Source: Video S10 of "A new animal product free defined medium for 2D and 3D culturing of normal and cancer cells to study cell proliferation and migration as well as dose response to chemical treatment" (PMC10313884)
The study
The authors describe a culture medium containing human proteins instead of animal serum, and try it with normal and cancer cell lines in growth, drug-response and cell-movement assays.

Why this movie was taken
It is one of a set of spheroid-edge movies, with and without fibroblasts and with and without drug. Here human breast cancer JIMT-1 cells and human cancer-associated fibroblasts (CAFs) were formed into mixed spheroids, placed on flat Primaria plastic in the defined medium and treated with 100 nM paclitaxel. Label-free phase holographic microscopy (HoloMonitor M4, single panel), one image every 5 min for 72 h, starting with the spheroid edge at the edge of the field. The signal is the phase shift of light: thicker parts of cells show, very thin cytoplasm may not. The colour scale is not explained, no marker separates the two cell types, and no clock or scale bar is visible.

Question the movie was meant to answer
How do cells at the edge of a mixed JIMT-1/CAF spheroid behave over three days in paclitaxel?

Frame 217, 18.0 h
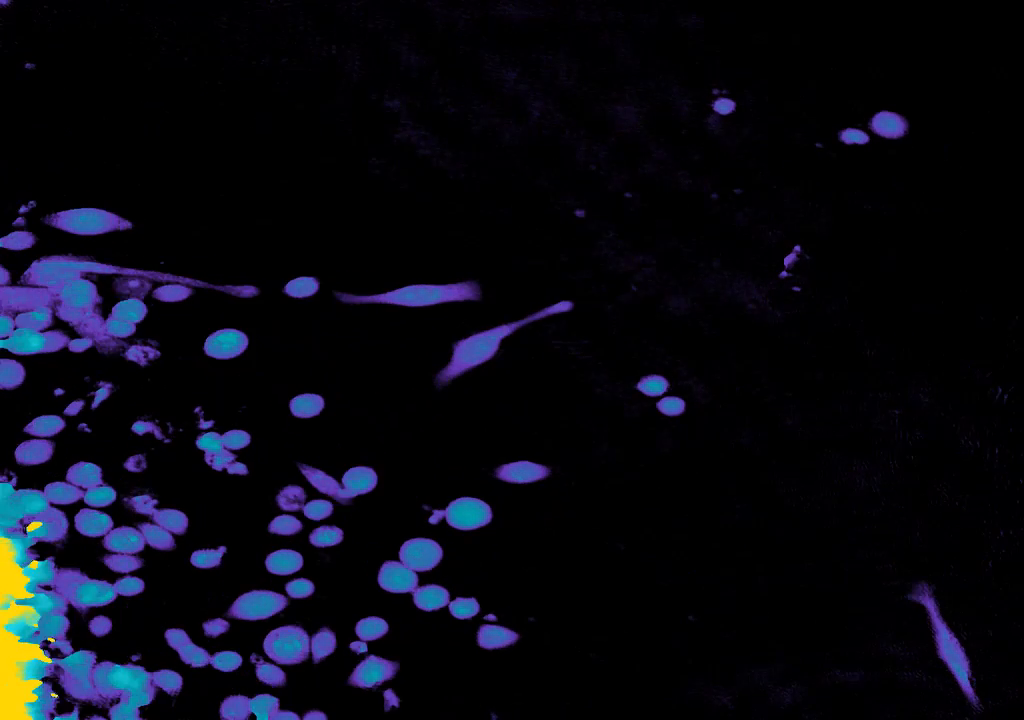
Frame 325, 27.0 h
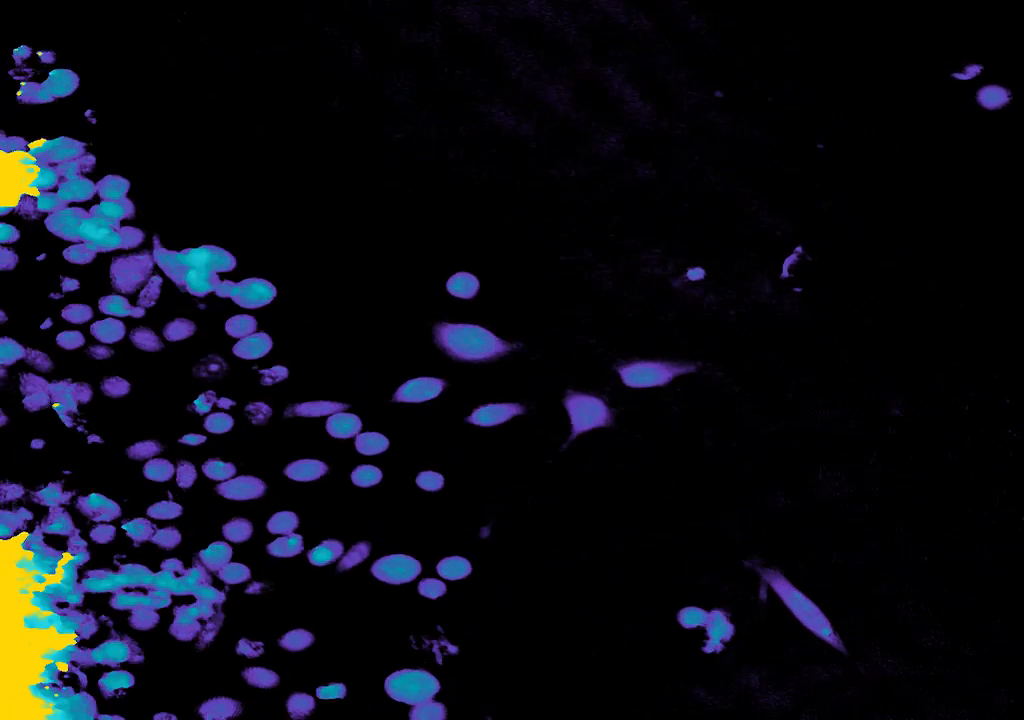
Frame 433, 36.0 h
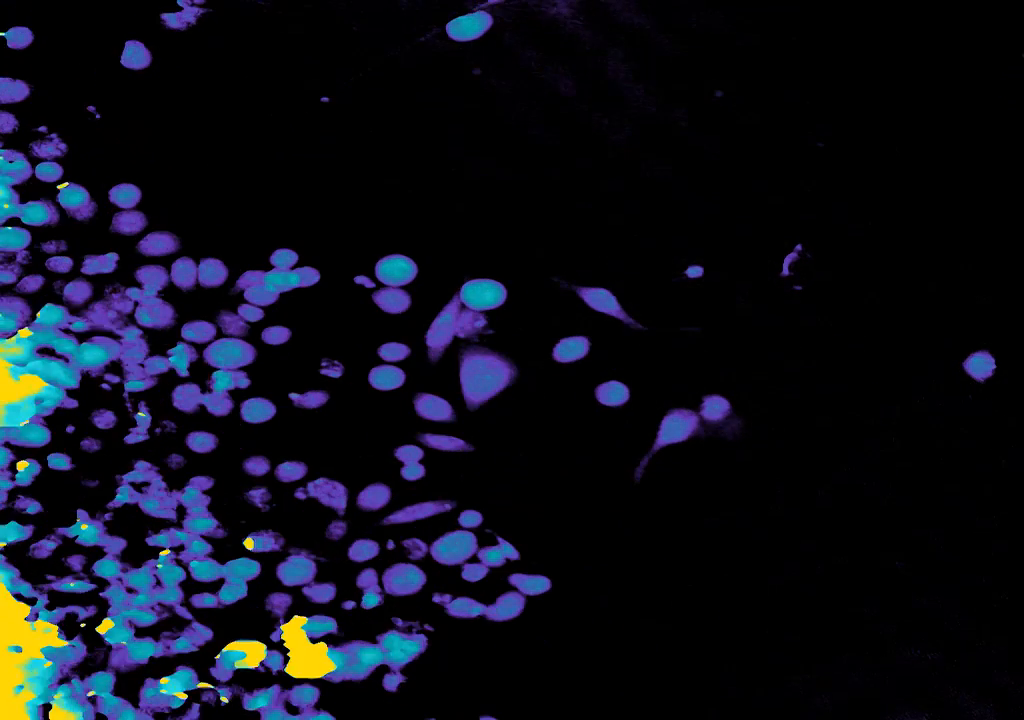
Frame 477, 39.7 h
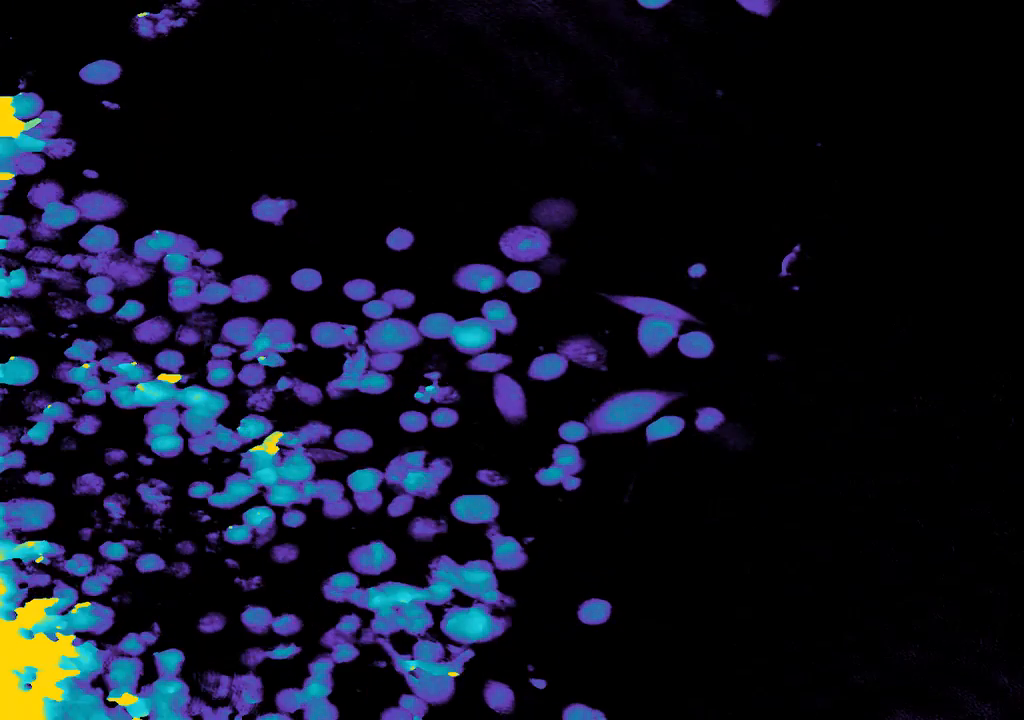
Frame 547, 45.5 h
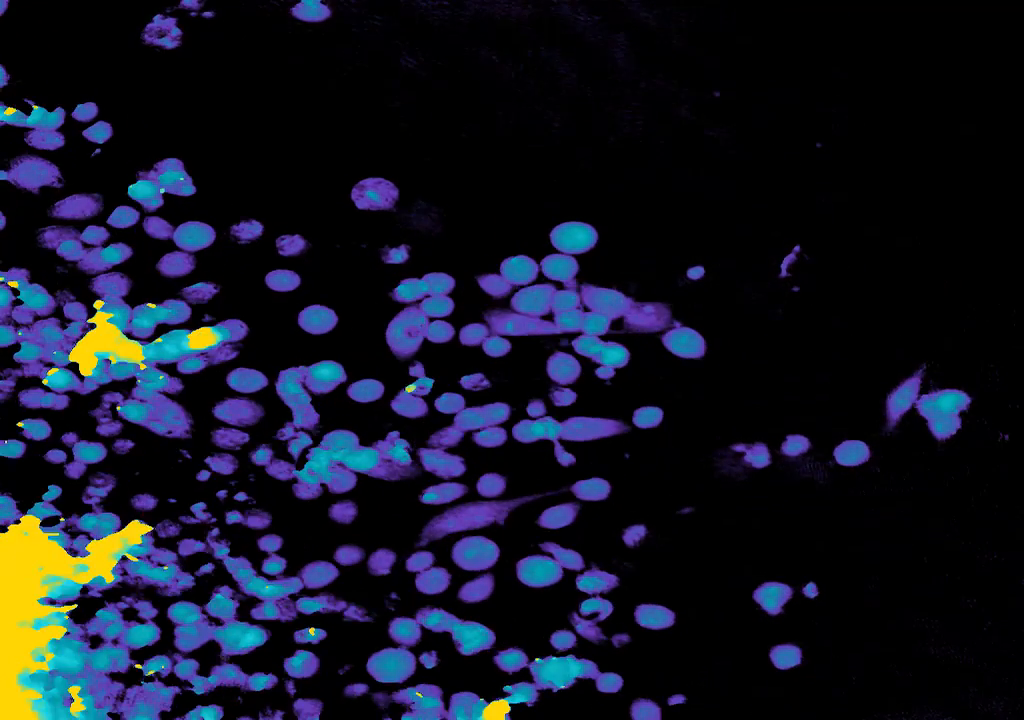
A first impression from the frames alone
A single file of compact cells follows the line where long CAF-like processes lay many hours earlier. Seen: from about 14 to 20 h a very long thin process and a spindle beyond it lie nearly end to end along one line. At 37.0 h compact cells form an evenly spaced file along approximately the same line, leading to broad cells at its outer end, and the population border stays near it for hours. Established: fibroblasts deposit matrix that can guide other cells. Inference: an earlier process or deposited track may guide later cells, a delayed form of CAF help that a search for side-by-side leadership would miss. A crowd edge lying there by chance is a strong alternative.

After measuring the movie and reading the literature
Cell file overlaps old process, probably by chance
At 37 h some cells at the side of a drug-treated tumour-cell and fibroblast spheroid briefly line up where a long thin cell process lay earlier, but the overlap is no better than chance in most tests and cells stop favouring that line as the crowd's border moves, so guidance by the old process is not supported.

Three tests the claim needs came out against it. The overlay of early processes on later cell tracks was not above local shifts (occupancy p 0.35, alignment p 0.31). The line is the most used lane in the movie, with 11 tracks, but shuffled data gave a lane that busy in 184 of 643 angle shuffles and 200 of 643 position jitters. And the preference for the line did not last as a fixed track should. Tests that would settle cause, namely labelled CAFs, a matrix stain, track removal and repeats, cannot be run on this movie.

What is seen is a real overlap in one movie. A thin process and a spindle lay along the crowd's upper flank at 14-20 h. At 37.0 h, 10 of 15 detections within 35 px of that line were within 18 px, and the field had not drifted. The file is uneven, partly two abreast and lasts only a short time. It forms when a cluster stretches outward behind two large bright cells and a broad cell. Its cells came from both sides of the line. Cells kept using the line between the two events, with empty spells of at most 5.5 h, and one compact cell ran its outer part at 6-9.6 h, before the process arrived.

The strongest evidence for guidance is that at 36-42 h cells on the line moved along it more than cells 20-60 px below (0.55±0.07, 32 tracks, against 0.11±0.09, 34). At 24-36 h this was not distinct. At 42-50 h the line scored 0.21±0.09, no higher than deeper cells, and by 60-72 h the most aligned cells were 60-100 px above it (0.41±0.09, 30 tracks). Alignment therefore seems to shift with the flank as the crowd spreads. Two results go against a simple flank account: edges in four movies show little general edge-parallel motion, and movie-wide path reuse is marginally raised (p 0.047). Reuse was not raised in S5, S7 or S9.

CAF identity is also unknown. Nothing is labelled, and S5, labelled JIMT-1 only, contains spindles too.

The paper's text, Fig. 5 and the supplement report bulk migration and closure rates, not path reuse. CAF-laid tracks that steer cancer cells are already published with direct tests (PMC10431708). I conclude that the overlap is visible but the delayed-guidance finding is not supported; flank traffic and chance suffice.

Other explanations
1. Residue left by any passing cell (about 0.10). For: traffic both ways at different times, marginal movie-wide reuse (p 0.047). Against: chance-level lane, loss of preference after 42 h. No stain.
2. Residue of the 14-20 h CAF process specifically (about 0.05). For: spatial match. Against: all the above, plus 1 earlier user, file cells from both sides, and unmarked identity; S5, labelled JIMT-1 only, also shows spindles.
3. Scratch or fibre in the plastic (about 0.03). Against: no linear feature in the low-level mean and no lasting preference; one without phase contrast is not excluded.
Drift: rejected. Leader-contact and free-flank running cannot be separated within the best explanation.

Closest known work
PMC10431708 (opened): migrating CAFs leave stable membranous tracks that MDA-MB-231 cells adhere to and follow; labelled, with CAF and track removal. Nearest to the first reader's idea. Same: delayed guidance is the mechanism proposed. Different: here nothing is labelled or removed and the overlap is at chance. Nothing is left as shown new.
PMC8257581 (opened): MDCK cells leave long-lived footprints that attract cells to visited areas; isolated cells on patterned protein.
PMC6342997, PMC9091308, PMC8375131 (search abstracts only): cancer cells moving on fibroblast protrusions; hyaluronan-coated vesicle trails of breast cells; fibroblast-led invasion along matrix tracks.

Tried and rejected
My first draft treated the top-ranked lane as evidence for a special lane; the shuffled search removed that. The persistence test after 42 h went against a fixed track. Process/track overlay with nulls: not convincing. General edge following: not found, coarse measure. Static scratch: none visible. Drift: rejected. Not possible here: CAF labels, matrix stain, track removal, replicate spheroids. Limits: the line was chosen after it was seen; automatic tracks are fragments (3,959, of which 357 exceed 18 detections), so origins are first tracked positions. The shuffle search used a coarser grid than the original search but gave the same observed maximum, 11. S9 decodes to 642 frames, 53.5 h at 5 min rather than the stated 72 h; only its first 521 frames were used.

